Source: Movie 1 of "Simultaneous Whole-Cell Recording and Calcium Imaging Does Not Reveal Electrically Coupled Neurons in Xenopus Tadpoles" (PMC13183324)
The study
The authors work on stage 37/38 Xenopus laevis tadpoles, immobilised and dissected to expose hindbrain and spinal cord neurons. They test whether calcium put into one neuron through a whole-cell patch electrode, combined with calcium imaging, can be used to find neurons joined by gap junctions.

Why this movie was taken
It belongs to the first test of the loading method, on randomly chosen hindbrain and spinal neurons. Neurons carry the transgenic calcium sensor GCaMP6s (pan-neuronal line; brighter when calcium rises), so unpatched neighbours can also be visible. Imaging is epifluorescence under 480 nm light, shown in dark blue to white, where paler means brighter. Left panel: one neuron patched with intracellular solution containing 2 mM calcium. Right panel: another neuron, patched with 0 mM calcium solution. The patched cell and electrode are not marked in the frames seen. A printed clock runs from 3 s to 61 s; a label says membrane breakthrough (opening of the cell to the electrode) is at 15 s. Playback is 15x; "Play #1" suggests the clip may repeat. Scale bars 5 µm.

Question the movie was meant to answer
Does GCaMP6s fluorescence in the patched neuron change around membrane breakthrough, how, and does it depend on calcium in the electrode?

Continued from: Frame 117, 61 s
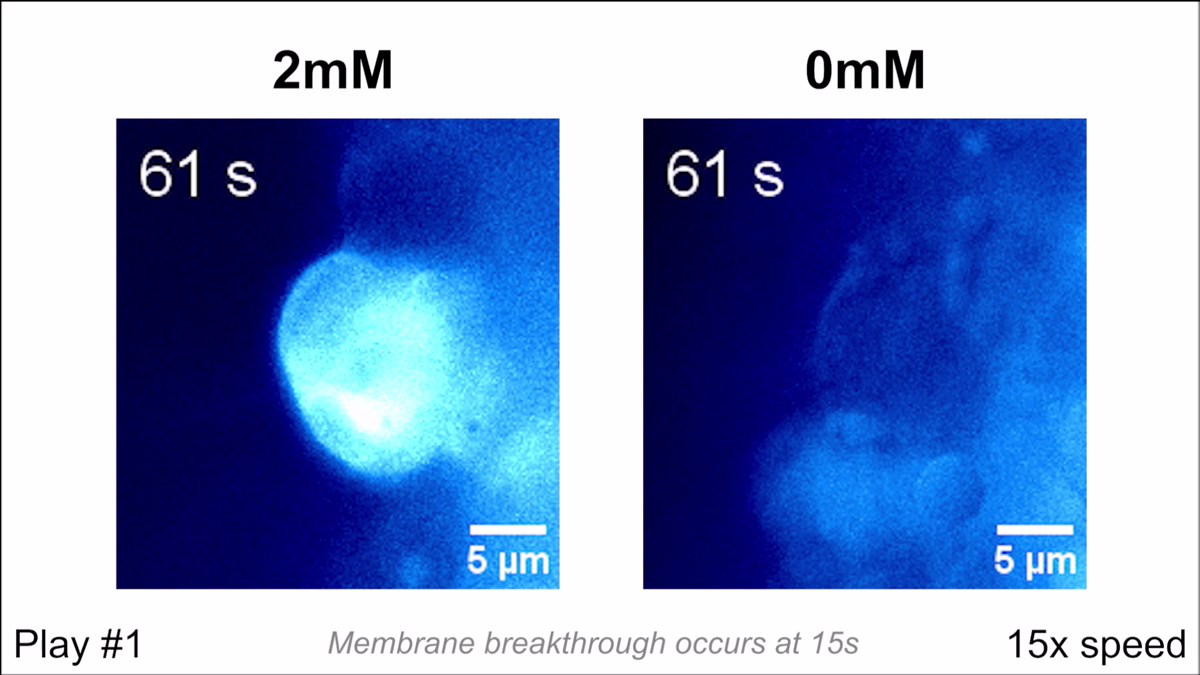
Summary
Neurons keep free cytosolic calcium very low with pumps, exchangers, buffers and organelle uptake, and GCaMP6s brightens when calcium rises. Before breakthrough, from 3 to 15 s, neither preparation shows a rise. In the 2 mM preparation, a neuron at the tissue edge brightens at 16 s, first at the point on its margin where faint lines, probably the electrode, meet it, then along its rim and a cytoplasmic band. Roughly a quarter of this rise is lost by 19 s, as if the first entry was limited or partly cleared. A far larger rise begins at 20 s, fills the soma from the electrode side toward its deeper end and levels off from 24 to 28 s, when supply probably matches or exceeds removal and the sensor may be saturated. The signal drops until about 32 s, pauses, then declines slowly but remains high at 61 s; bleaching, sensor loss and partial recovery cannot be separated. The soma above never brightens convincingly. In the 0 mM preparation no neuron brightens. An initially bright soma there, probably not the patched one, fades throughout without a clear change at breakthrough, probably from bleaching and drift, though a falling calcium level is possible.

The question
Largely answered for this pair. In the 2 mM neuron, GCaMP6s fluorescence rises within about a second of breakthrough (15 to 17 s), partly falls by 19 s, then surges at 20 s and stays far above baseline through 61 s. In the 0 mM preparation, the large dim soma met by the probable electrode fades at the same rate just before and just after breakthrough, and no other cell rises (compare 3, 19, 36 and 61 s). Breakthrough alone therefore did not cause a detectable rise there. The contrast is clear and supports dependence on electrode calcium. However, there is one neuron per solution, the electrodes are only inferred from faint lines, and access is not reported, so injury or unequal access could contribute. Secondary entry or ER release also remains possible.

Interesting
1. Calcium in the 2 mM neuron rises in two steps, at 16 and 20 s. The step is clear but its cause is not: clearance may have been overwhelmed, access may have improved, or calcium channels or ER stores may have opened. Recording access resistance and membrane current during imaging, with channel or store blockers, would separate these.

2. The loaded profile contains a rounded, dimmer interior and a bright band with a sharp edge, best seen at 19 and 61 s. Before breakthrough it looks two-lobed because its margin is indented at the probable electrode, yet the parts above and below the interior load almost together. I favour one soma with a sensor-poor nucleus, but two closely coupled or overlapping cells are possible. A nuclear marker, confocal imaging and a dye too large for gap junctions would decide.

3. Deeper tissue in the 2 mM preparation brightens faintly and briefly at 16 s and again at 35 s. At 35 s the loaded soma does not brighten with it, so spilled light is not the cause. Activity shared by many neurons or a small focus step could explain these; my confidence is low. Motor nerve recording during imaging, a calcium-insensitive marker and unpatched controls would test this. Such background events also matter for the study's aim, because they could be mistaken for calcium passing through gap junctions.

